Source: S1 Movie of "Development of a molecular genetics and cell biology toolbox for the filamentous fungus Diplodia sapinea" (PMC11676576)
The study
The authors set up Agrobacterium-mediated genetic transformation for Diplodia sapinea, a filamentous fungus that attacks pines, together with a small-scale infection assay on pine seedlings. As a test case they made a strain expressing a fluorescently tagged histone.

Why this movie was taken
It is part of the basic description of the transformed strain GD1_14, grown without a plant on Vogel's minimal medium (VMM) agar. In this strain the nitrate reductase gene niaD is replaced by a hygromycin resistance cassette and histone H2B fused to mCherry, driven by the fungus's own tef1 promoter. It is a single panel of live hyphae: brightfield (grey) merged with H2B-mCherry fluorescence (red, excited at 580 nm). H2B is a chromatin protein, so the tag is meant to mark nuclei. The methods describe imaging agar blocks cut from cultures on a ZEISS Axio Observer Z1 microscope. Frame interval, total duration and scale are not given, and no clock or scale bar is visible in the frames seen.

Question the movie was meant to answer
Where is the H2B-mCherry signal in living hyphae, and how is it distributed over time?

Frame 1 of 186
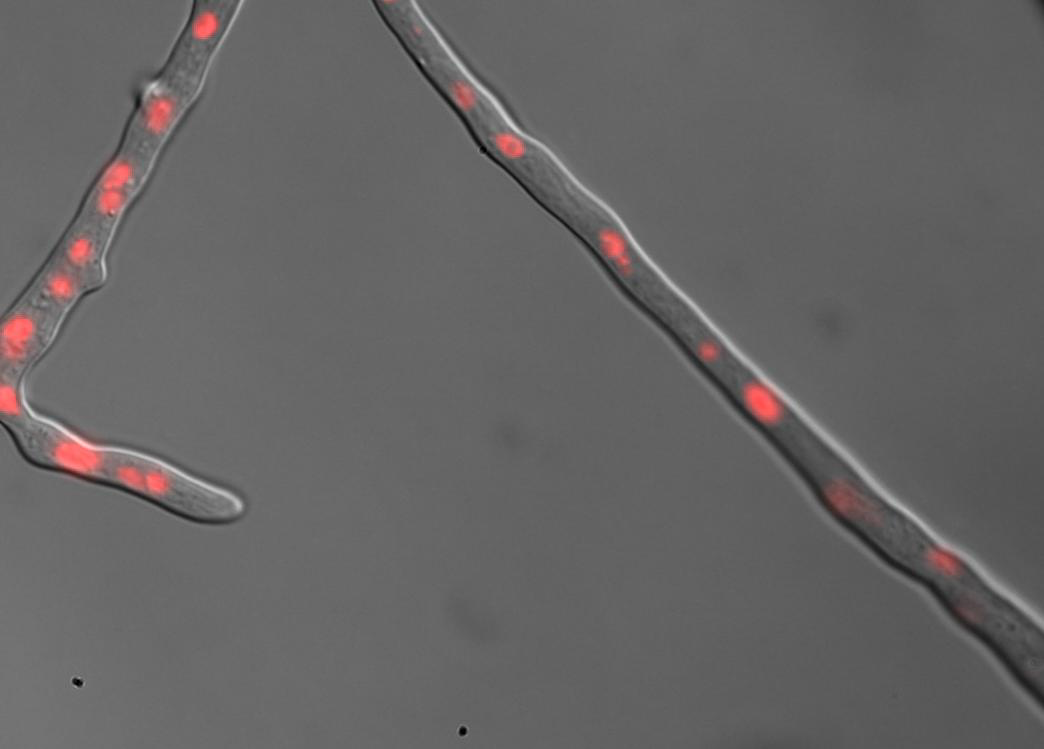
These hyphae of *Diplodia sapinea* are walled tubes housing many nuclei in shared cytoplasm. In filamentous fungi generally, a hypha lengthens only at its tip, where vesicles carried along the cytoskeleton deliver membrane and wall-building enzymes, while nuclei follow behind, moved by motors and cytoplasmic flow and multiplied by mitosis. H2B-mCherry, made from the fungus's own tef1 promoter, should be built into nucleosomes and so report chromatin; the movie tests whether it stays there and how nuclei are distributed as the hyphae live and grow.

At the start, H2B-mCherry is concentrated in discrete bodies strung along both hyphae, with little signal in the cytoplasm between them, as expected for nuclei in a multinucleate cell. Some bodies have a darker interior, probably the nucleolus, which is poor in chromatin. They differ in size and brightness, which could reflect DNA content, cell-cycle stage or overlapping nuclei, though the faint, blurred ones may simply lie out of focus. Close pairs could be sister nuclei or chance neighbours.

The left hypha ends in a rounded, intact apex free of nuclei, with three signal bodies trailing behind it, the arrangement of a polarized tip. A small bulge on its flank may be a branch initial. One frame cannot show whether either is growing.

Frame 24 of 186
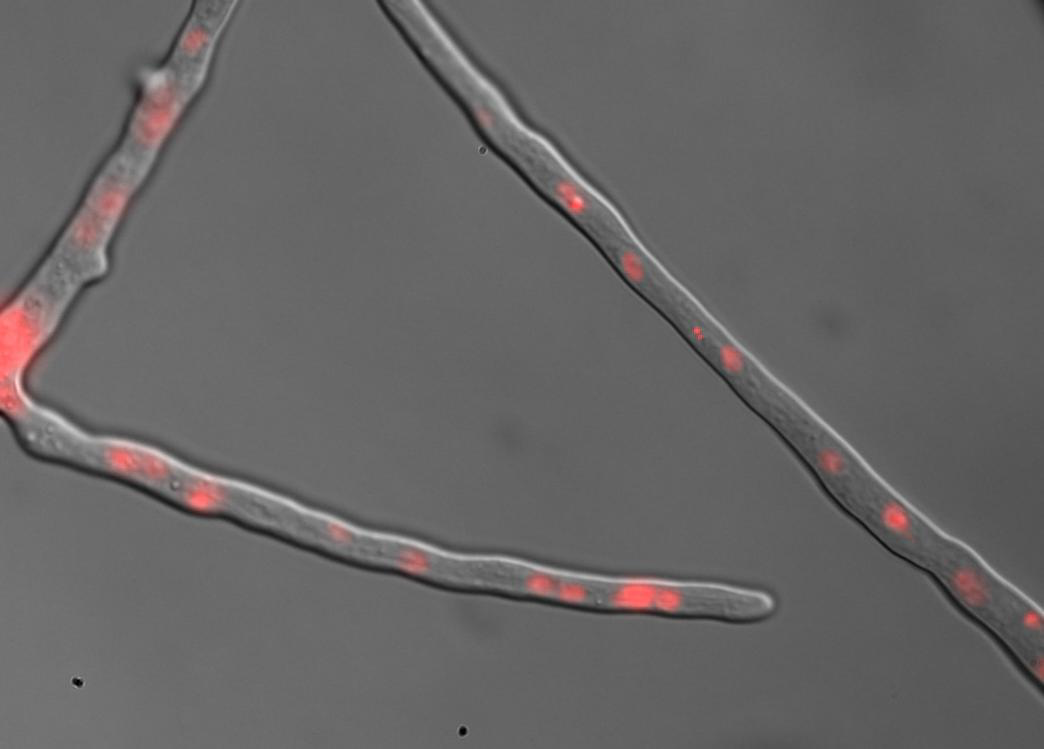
The hypha at the left is in fast, sustained tip growth and is drawing nuclei forward with it. Its apex advances by nearly the same amount each frame, more than doubling the length beyond the bend, while the older walls stay put: new wall is added at the tip alone. A prominent H2B-mCherry body keeps a roughly constant distance behind the apex, and the nuclei past the bend rise from about three to nine. Some visibly round the bend from the older hypha, so supply explains at least part of this; no mitosis is resolved in this hypha.

Nuclei in the neighbouring hypha also stream one way, at about the tip's pace, probably toward an apex out of view. Near frames 10 to 15 many of them become compact, then are followed by smaller bodies, several in close pairs, and the typical nuclear area falls by about a third while the growing hypha shows no such drop. Nuclei there have probably divided. Bulk flow probably drives the stream, but the changing spacing between nuclei suggests motors too.

The flank bulge has not elongated, weakening the branch-initial idea. Near the bend, signal becomes a broad bright mass, perhaps crowded nuclei blurred by defocus.

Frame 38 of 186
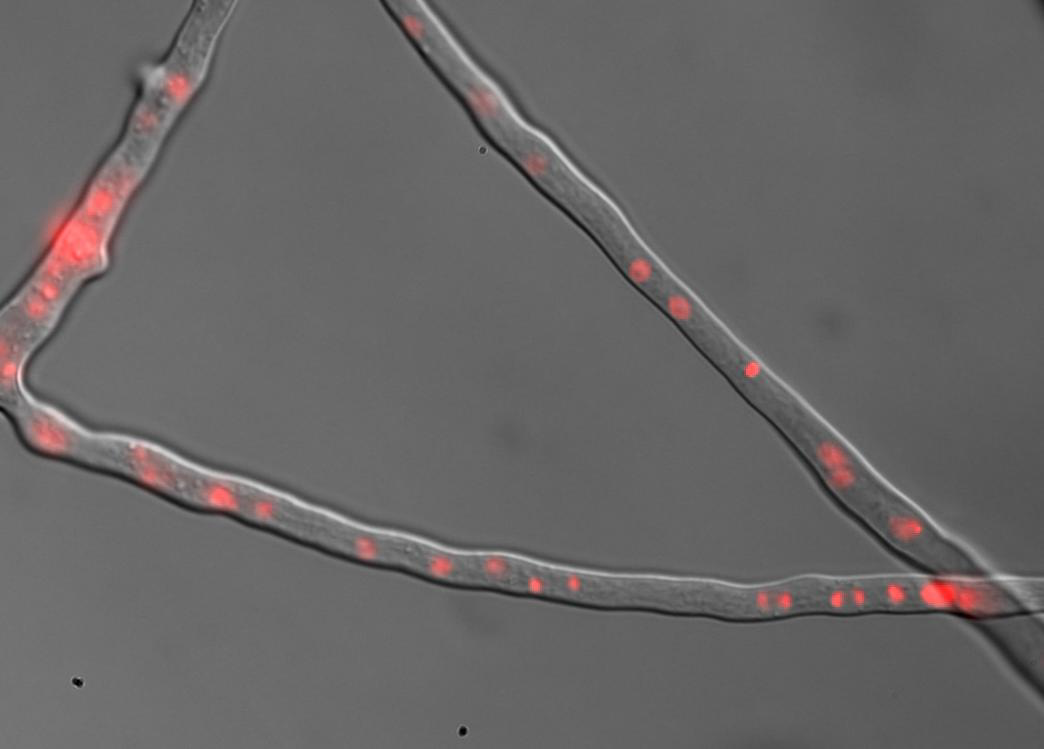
The left hypha keeps growing at its steady pace and crosses the neighbouring hypha without slowing, turning or visibly fusing, so it probably passes above or below it; the apex has now left view.

H2B-mCherry nuclei still follow the tip. Several behind it have become smaller and sharper and now sit in close pairs where single bodies lay shortly before. This suggests a near-synchronous mitosis with condensed chromatin, though nuclei bunching together or coming into focus could look similar. Nuclei in the neighbouring hypha keep streaming onward.

The bright mass moves the other way, from the bend back along the older hypha to the flank bulge, and now shows discrete bodies within it, supporting a nuclear cluster. Nuclei thus leave the bend in both directions. The earlier claim that the older arm supplies the tip is therefore doubtful: the bend may be a branch point fed from out of view, or motors may pull some nuclei against the flow.

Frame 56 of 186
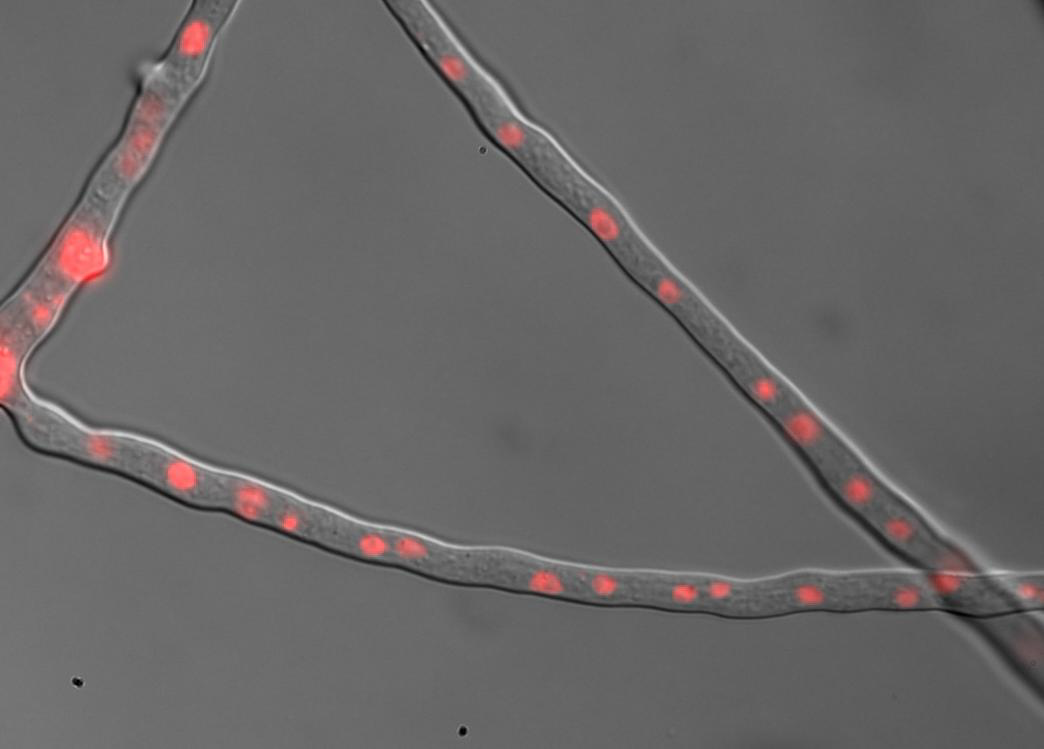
The older arm now holds a cluster of nuclei in place while its neighbours move on. The bright H2B-mCherry mass, which had travelled back from the bend, stops at the flank bulge, stays there and ends as a compact body filling the bulge, while smaller nuclei change position on both sides. Bulk flow would be expected to carry it along, so it is probably anchored, or lodged in the wider pocket and sheltered from flow. Crowded nuclei remain likelier than one giant nucleus, given its lumpy interior. A second mass gathers and persists at the bend. The bulge wall still has not grown out, so nuclear crowding alone has not launched a branch.

In the growing branch and the neighbouring hypha, nuclei keep being replaced. The small, sharp pairs give way to mostly larger, rounder bodies, one in the neighbouring hypha with a dark centre, probably the nucleolus. That fits a return to interphase, but these may be different nuclei, so synchronous mitosis remains unproven.

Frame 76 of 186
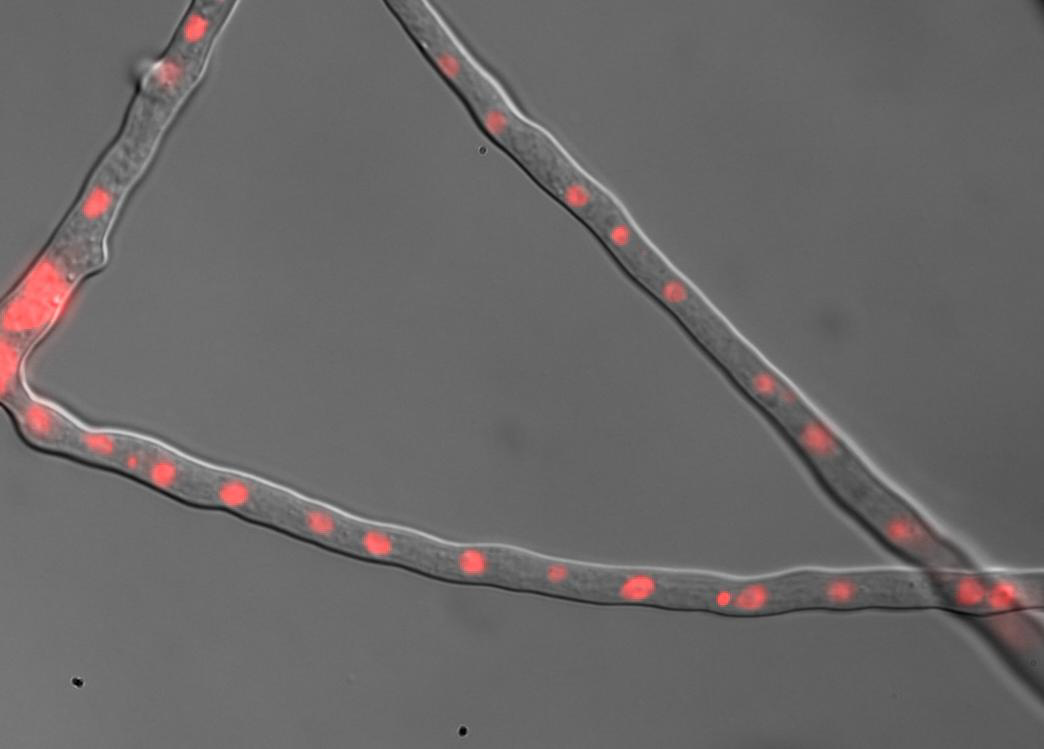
The older arm releases its nuclear cluster from the flank bulge, so the cluster was held there only temporarily. H2B-mCherry signal stays at the bulge for most of the interval. It then spreads into a long, bright mass beside it, and this shifts toward the bend, leaving the bulge filled with granular cytoplasm. Such a late reversal, after a long stay, fits motors or a change in local flow better than a permanent anchor. The mass is now larger than the body that filled the bulge, so nuclei from the bend have probably joined it, although a separate cluster could have replaced it. The older arm may therefore still feed nuclei back to the bend, which revises my doubt about it as a source.

The branch keeps receiving nuclei at the bend and passing them on toward its tip. Its nuclear number changes little, so entry and exit are roughly balanced, while its nuclei grow larger and brighter, as expected in interphase after a division. Close pairs still form and part as nuclei pass each other, so pairing alone says little. In the neighbouring hypha nuclei turn compact and then become smaller by about a quarter, with tiny fragments among them, so they may be dividing out of step with the branch.

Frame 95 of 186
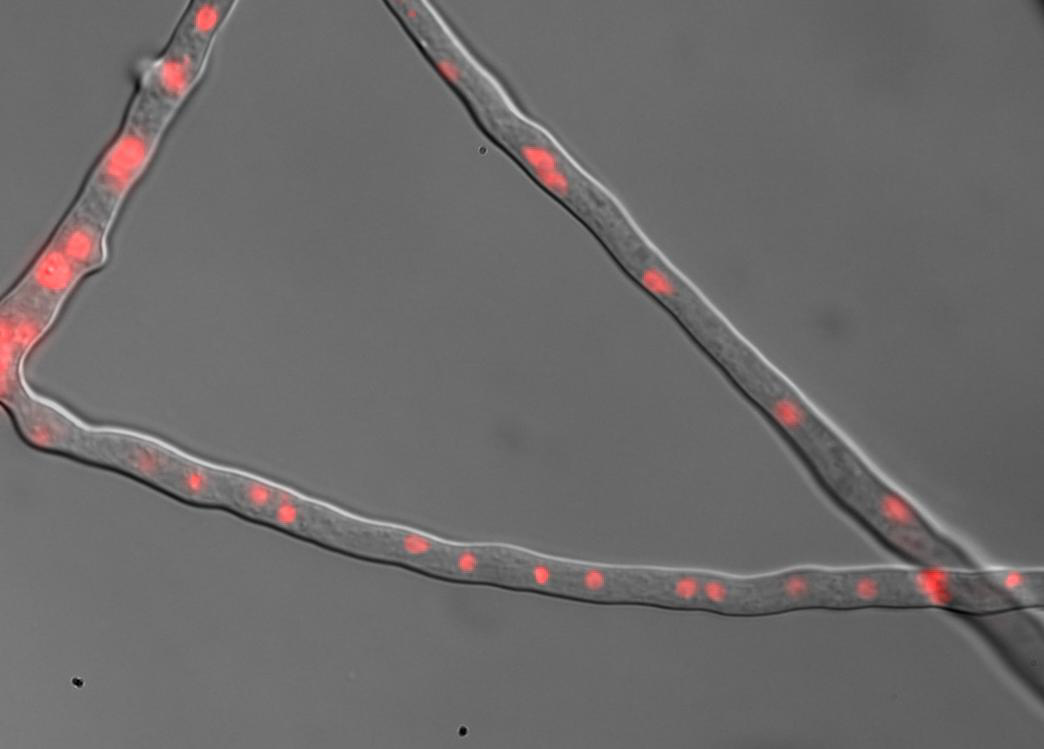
The older arm disperses its bright mass: H2B-mCherry at the bend resolves into several large bodies, some of which move past the flank bulge and away from the bend. Traffic there has reversed again, which fits local, changing transport. This supports a cluster, though some rounded bodies are wider than the branch's nuclei and may be single enlarged nuclei.

The growing branch divides its nuclei in a wave. For much of the interval the stretch just past the bend lacks nuclei, so supply falters while those ahead keep advancing. Near the end, large nuclei condense into small, bright bodies and then give way to smaller ones, several in pairs, first in the tipward part and soon nearer the bend. Within a few frames the typical nuclear area falls by more than a third, the H2B signal per nucleus by about half, and the number short of the crossing rises from about 8 to 12 with few arrivals and steady focus. Nuclei of *Aspergillus nidulans* sharing one cytoplasm divide para-synchronously in the same way (PMC4492595). Spindles are not visible, so sister pairs are inferred. The older arm and neighbouring hypha show no matching shrinkage.

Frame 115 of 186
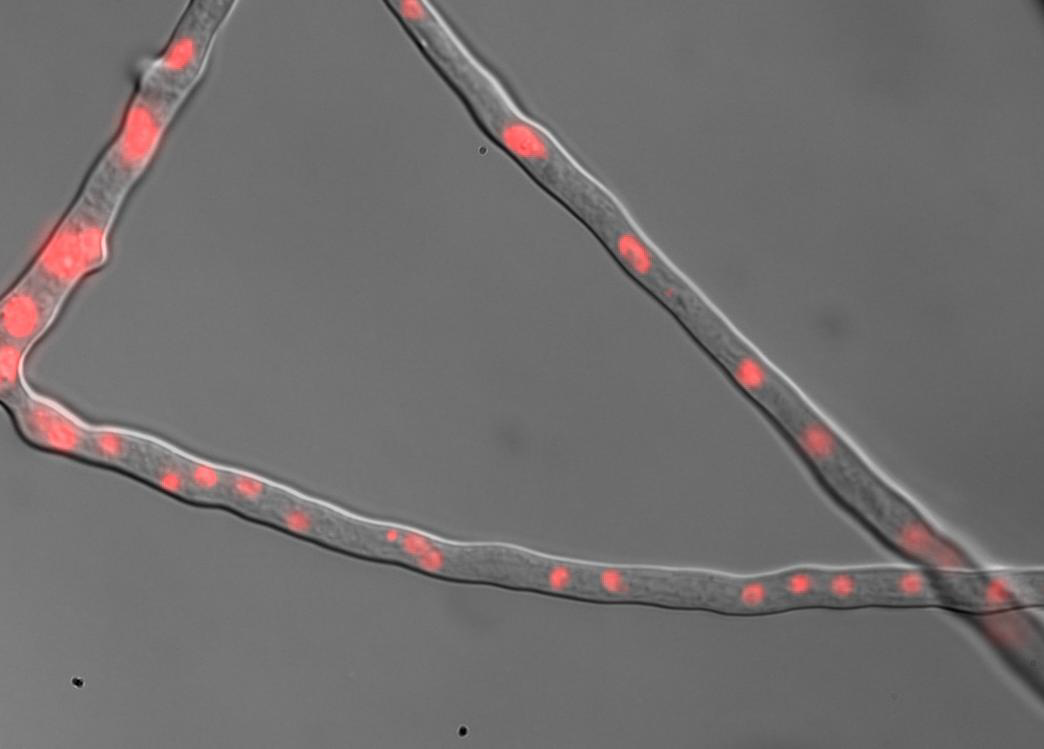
The older arm sorts its nuclear traffic, holding some nuclei at the flank bulge while letting others pass. A large H2B-mCherry body with a small bright spot inside, probably the same one seen just short of the bulge earlier, settles beside it and finally spreads into it. Smaller bodies meanwhile move on, away from the bend. This second retention suggests that the wider pocket repeatedly traps nuclei, through slack flow or cytoskeletal tethering, yet its wall still does not grow out.

The branch loses its steady tipward transport: after the division its nuclei mostly hover, with little net advance until the last few frames. The bend feeds it in bursts: the stretch just beyond it briefly empties, then refills with several nuclei, followed by a large, grainy body that may be a cluster able to string out in the narrower tube. The branch still holds about 15 nuclei. They gradually brighten and enlarge slightly, with no new synchronous shrinkage, as expected in interphase after a mitotic wave.

In the neighbouring hypha, one nucleus forms a crescent around a dark area, probably the nucleolus, as expected in interphase.

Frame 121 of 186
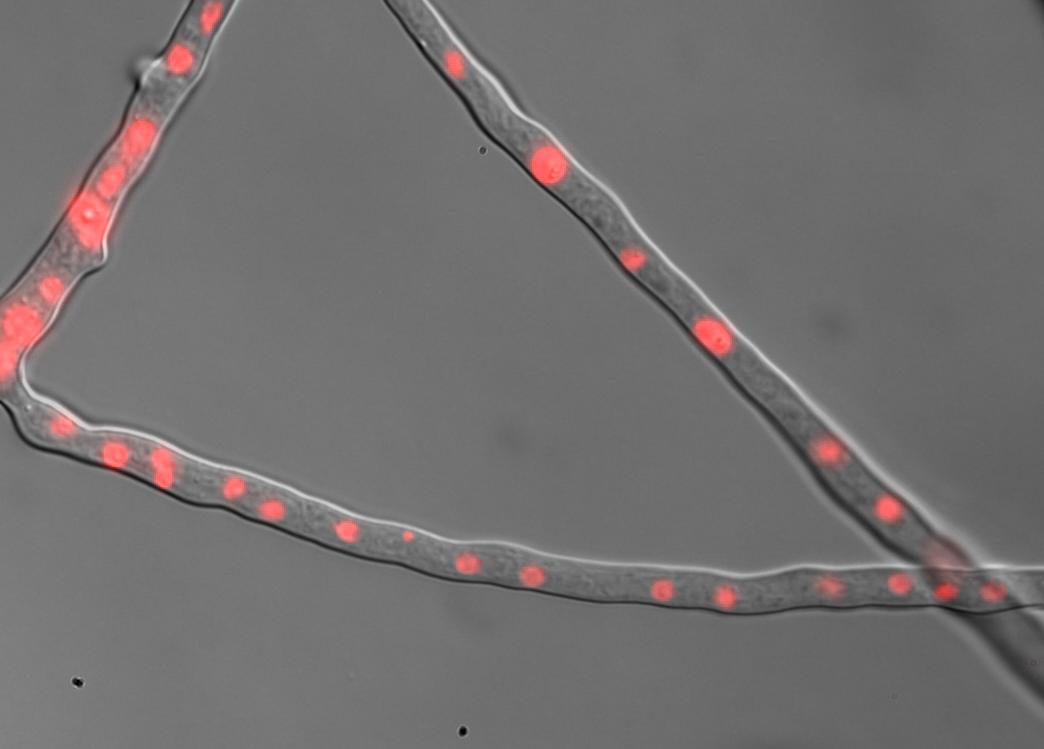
The older arm frees its second batch of nuclei from the flank bulge. The H2B-mCherry body with the small bright spot stays there for most of the interval, stretching and rounding up, then slips past, away from the bend, while another mass collects at the bend. The first release went toward the bend, so the pocket delays nuclei without setting their direction. The persistent spot suggests one enlarged nucleus within the crowd; it may be a refractile nucleolus.

In the branch, neighbouring nuclei travel independently: one pair separates as it advances, while elsewhere two separate bodies close up into a pair. Pairing alone is thus poor evidence of mitosis. A tiny body barely moves while its neighbours advance, so flow does not carry everything equally; it may be a tethered nuclear fragment. The grainy body behind them becomes compact rather than clearly stringing out, weakening my dispersal idea.

The neighbouring hypha moves its nuclei over twice as fast as the branch, large ones included, so size alone does not explain retention.

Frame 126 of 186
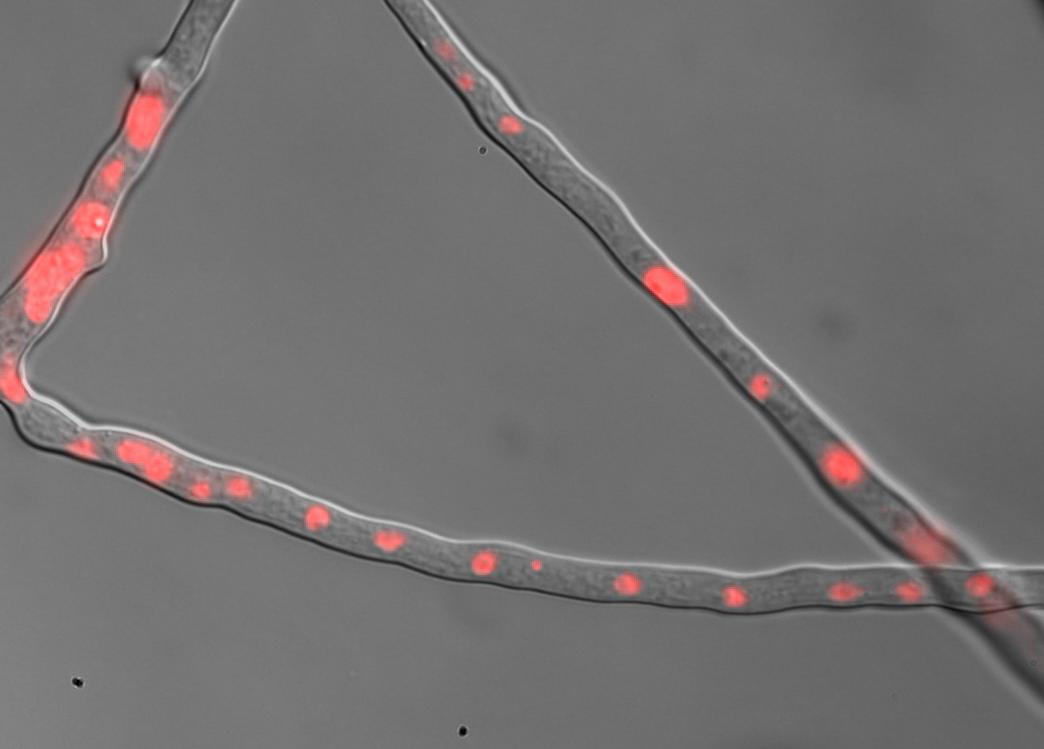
The two hyphae now separate flow from local transport more clearly. In the neighbouring hypha, two large nuclei with a small one between them advance together, keeping order and spacing despite their different sizes, which is best explained by shared bulk flow. A small body behind them nearly catches the first large nucleus, then appears to move back while that nucleus carries on. If it is the same body throughout, a motor is probably hauling it against the flow.

In the branch, advance is uneven: many H2B-mCherry nuclei move forward early, then nearly stop. The tiny body passes a larger nucleus that hardly advances, so my suggestion that it was tethered cannot hold for long.

In the older arm, the nucleus with the bright spot slipped past the flank bulge but then stalls just beyond it, now more distinct. The mass from the bend moves up beside the bulge behind it. Nuclei therefore queue outside the pocket too, weakening the idea that its shape traps them. No division is resolved.

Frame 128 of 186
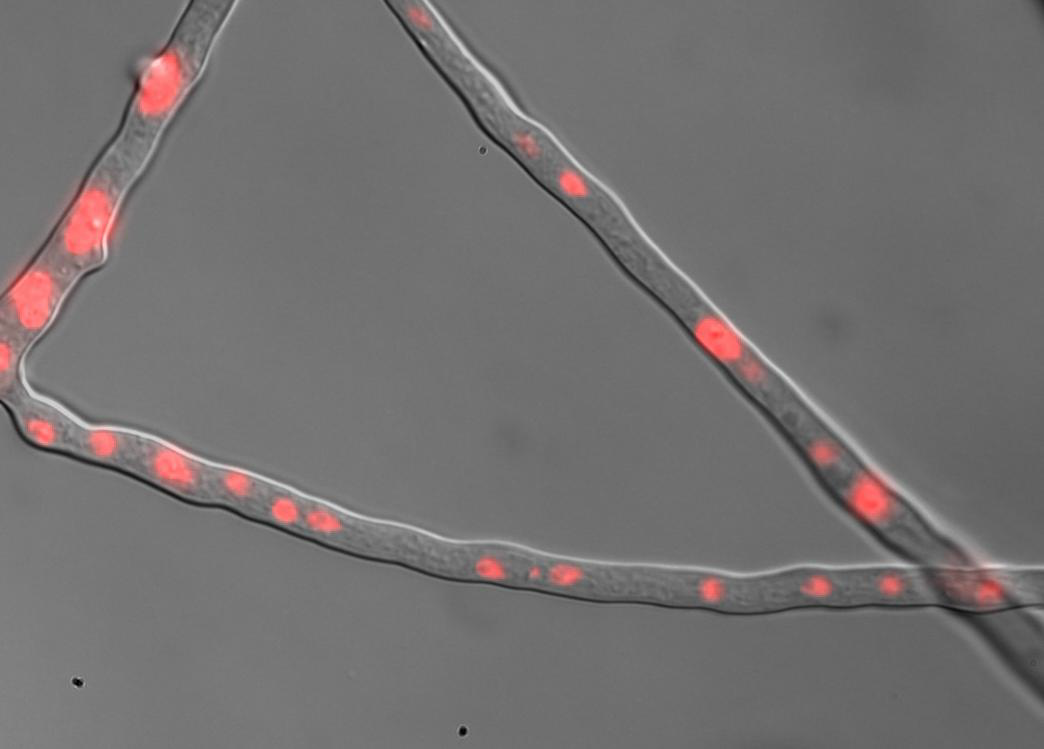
The branch pauses its forward nuclear traffic, and opposite movements now share one hypha. By nearest matching, most nuclei short of the crossing slip back toward the bend, while a few barely move or bunch around the tiny body, leaving a gap behind them. Such mixed motion fits motors better than uniform backflow, though lookalike nuclei could be swapped.

In the older arm, the queue breaks up: the farthest large H2B-mCherry body continues away from the bend, while the mass retreats toward it and becomes compact. The body with the bright spot stays beside the flank bulge, so retention is local and selective.

In the neighbouring hypha, nuclei advance, then slow together, as shared flow would predict. But the small nucleus outruns the large one behind it and closes on the one ahead, correcting my claim that they kept their spacing. A faint body also appears behind it, perhaps by focus change; division is not resolved.

